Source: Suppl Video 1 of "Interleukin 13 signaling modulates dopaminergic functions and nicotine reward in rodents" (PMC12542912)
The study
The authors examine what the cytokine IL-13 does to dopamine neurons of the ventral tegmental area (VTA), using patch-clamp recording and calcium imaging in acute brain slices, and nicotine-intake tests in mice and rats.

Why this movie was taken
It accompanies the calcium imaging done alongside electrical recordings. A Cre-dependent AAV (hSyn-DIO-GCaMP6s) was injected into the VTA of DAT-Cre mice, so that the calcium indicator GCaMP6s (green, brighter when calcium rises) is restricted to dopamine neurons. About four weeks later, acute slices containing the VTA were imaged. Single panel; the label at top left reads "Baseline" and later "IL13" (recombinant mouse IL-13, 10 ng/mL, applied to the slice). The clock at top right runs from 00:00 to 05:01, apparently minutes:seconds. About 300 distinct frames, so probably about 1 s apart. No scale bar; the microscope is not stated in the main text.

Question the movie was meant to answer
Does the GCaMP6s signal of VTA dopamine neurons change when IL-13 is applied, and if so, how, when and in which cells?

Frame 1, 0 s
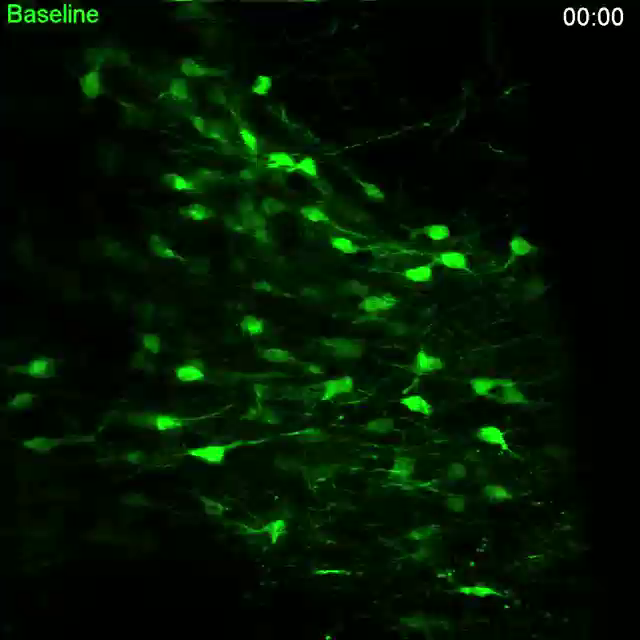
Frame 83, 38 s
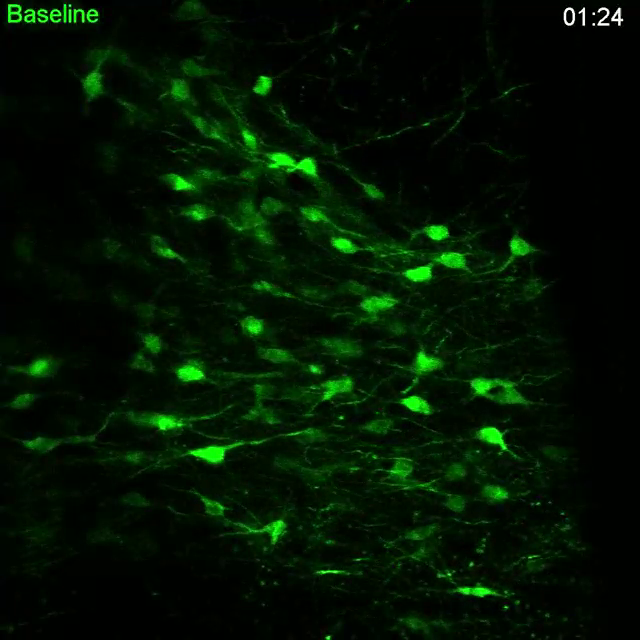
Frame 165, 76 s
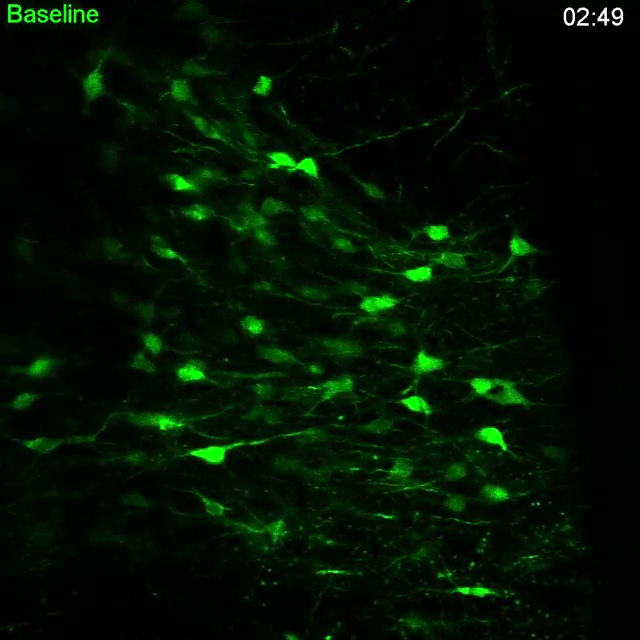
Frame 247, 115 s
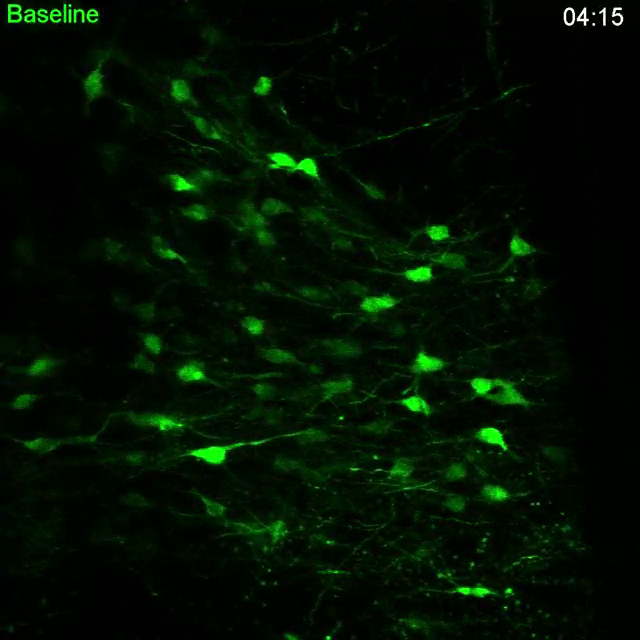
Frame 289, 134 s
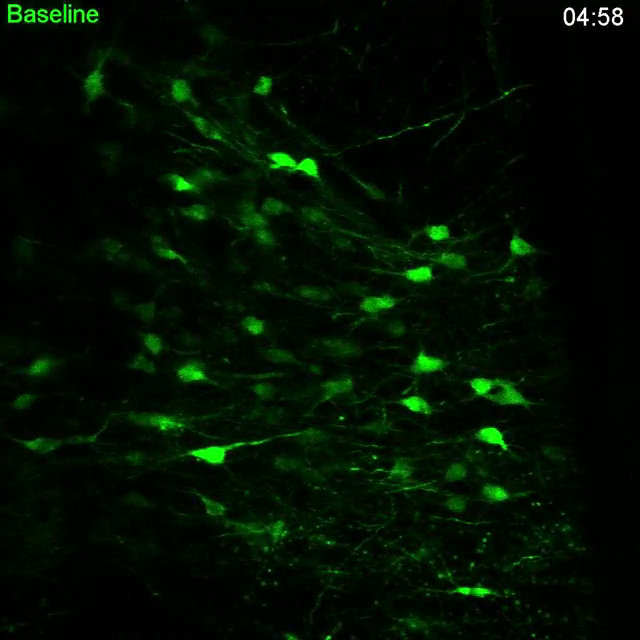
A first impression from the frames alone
A regular neurite calcium rhythm slows several-fold after IL-13. Seen: the neurite cycles about every 17-20 s at baseline. Under IL-13 its bouts spread to roughly 30-40 s and then about 70 s, with dark pauses (flashes near 02:10, 03:23 and 04:34). Its peaks stay bright, so it is still in the field and its indicator still works. Timing is less sensitive than brightness to bleaching and focus. Inference: a local or cell-wide burst generator is slowing, perhaps through longer pauses. Its dips were already deepening late in baseline, so rundown could explain the trend.

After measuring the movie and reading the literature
One nerve fibre's calcium pulses grow rarer
In a mouse brain slice, one dopamine-neuron fibre pulsed with calcium about every 20 seconds and, after the immune signal IL-13 was added, its pulses became about 70 seconds apart, but similar changes of pace occur in other fibres without IL-13, so the cause is not shown.

What is missing comes first. No vehicle slice, washout or receptor block exists for this slice, so the movie cannot say that IL-13 caused the change. The checks that could be run mostly went against a specific effect.

What is seen is clear, in one neurite. It pulses with calcium through the baseline: 18 peaks in five minutes, mostly 15-21 s apart with some 8-s doublets. Early in the IL-13 run its bouts are still high and partly fused. From about 45 s they separate, and the merged intervals run 24, 36, 27, 37, 73 and 69 s, against a baseline median of 21 s. It then rests at a floor of about 9 grey levels, yet each pulse still reaches 54-62, against 75-80 before. Decay is slightly faster, 11 against 14.5 s, so indicator kinetics are not the reason. Unclipped pixels and flat neighbouring background exclude clipping and focus.

The cause is untested. A linear forecast from baseline does not predict the 70-s gaps, but estimated drive had fallen by about a third in the last baseline minute. Such changes also happen without IL-13. In the second half of baseline, 3 of 12 rhythmic processes develop a gap at least three times their own median. In Suppl Video 2, counts halve in 9 of 17 rhythmic processes from baseline to nicotine, much as in 12 of 23 here from baseline to IL-13. Of 16 processes rhythmic in both epochs, 10 lengthen, 6 shorten and 4 at least double; the fast starters lengthen, while slower starters mostly shorten, as regression to the mean would give. Another neurite goes from two events to six. In Video 2, IL-13 after nicotine raises counts in 24 regions and lowers them in 11.

In favour of IL-13, events fall in 32 of 52 regions and rise in 15, and reverse selection is near even, so this slice did lose some activity. The paper shows IL-13 slowing spikes over 5-10 minutes, with reduced Ih, dependent on HCN channels and the receptor. Its calcium plots are five-minute averages without time courses. Bursting dopamine cells in slices are known from paired recordings.

My reading: spontaneous wandering or rundown 0.50; IL-13 lowering excitability 0.35; a burst generator specifically retimed 0.06. What remains new is one neurite's pulse timing, a possible instance of the reported inhibition.

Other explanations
1. IL-13 lowers excitability, so bouts are rarer and shorter (0.35). For: the paper's firing falls 3.3 to 1.6 Hz with about 3 mV hyperpolarisation over 5-10 min, matching the onset here; counts fall in 32 of 52 regions, rise in 15, same in 5 (Wilcoxon p = 0.016, regions not independent); 20 of 23 baseline-rhythmic processes have fewer events, while the reverse selection is near even (8 fewer, 6 more of 15), so selection alone does not explain the whole fall. Against: (516,386) goes from 2 to 6 events; Video 2 does not repeat it; drive fell before IL-13.
2. A burst generator specifically retimed through longer pauses: a subset of rival 1 (0.06). Against: only 4 of 16 at least double; shorter bouts and lower peaks also change.
3. Light exposure or photodamage (0.10). For: field dims within every epoch of both movies and partly rebounds after one pause. Against: in the main movie the field drops across the unlit pause (15.6 to about 7.7); events stay bright. Bleaching alone cannot lengthen intervals.
4. Focus, compression or clipping (0.03). Against: unclipped pixels agree, background flat. Clipping makes the amplitude comparison approximate.
5. Process cut off from, or silenced with, its soma (0.02): untestable; no clear partner (highest correlation elsewhere 0.40 at baseline, 0.52 under IL-13, about 50 px along the same line).

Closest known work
Nearest: PMC12542912 (opened, the source): same drug, cells and movie; lower spike rate and mean calcium. Left as new: only the calcium-pulse timing of one neurite, cause untested.
PMC8177503 (passages opened): paired GCaMP and cell-attached recording in VTA dopamine neurons in slices; spontaneous bursting and pacemaking cells; no cytokine, picrotoxin present.
PMC10730389 (passages opened): HCN channels govern dopamine-neuron pacemaking; no IL-13 or slow calcium pulses.
PMC5507868 (passages opened): model of SK channels and firing regularity; not multi-second rhythms.
PMC9839781 (abstract only): IL-13 raises synaptic activity in other neurons; opposite direction.
PMC5818474 (abstract only): cocaine and network-driven slow oscillation in VTA firing; no IL-13.

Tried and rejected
First field count with a fixed brightness threshold (128 to 78 events in 30 active regions, 22 down, 8 up): rejected as biased by dimming. Counts scaled to brightness, with regions picked on baseline, IL-13 or both, still fall (p 0.037, 0.020, 0.016). My earlier weight on IL-13 (0.55) was lowered after the no-drug gap count, reverse selection and Video 2 epoch comparisons. Video 2 nicotine traces are partly clipped, so lower counts there may be understated. Checks (memory) and 22 (syntax) failed. Video 2 times printed in a check are half the true times; corrected in checks. Suspected reuse of footage (r 0.86 in one Video 2 neurite, IL-13 against washout) rejected: field median r 0.03, frames differ.

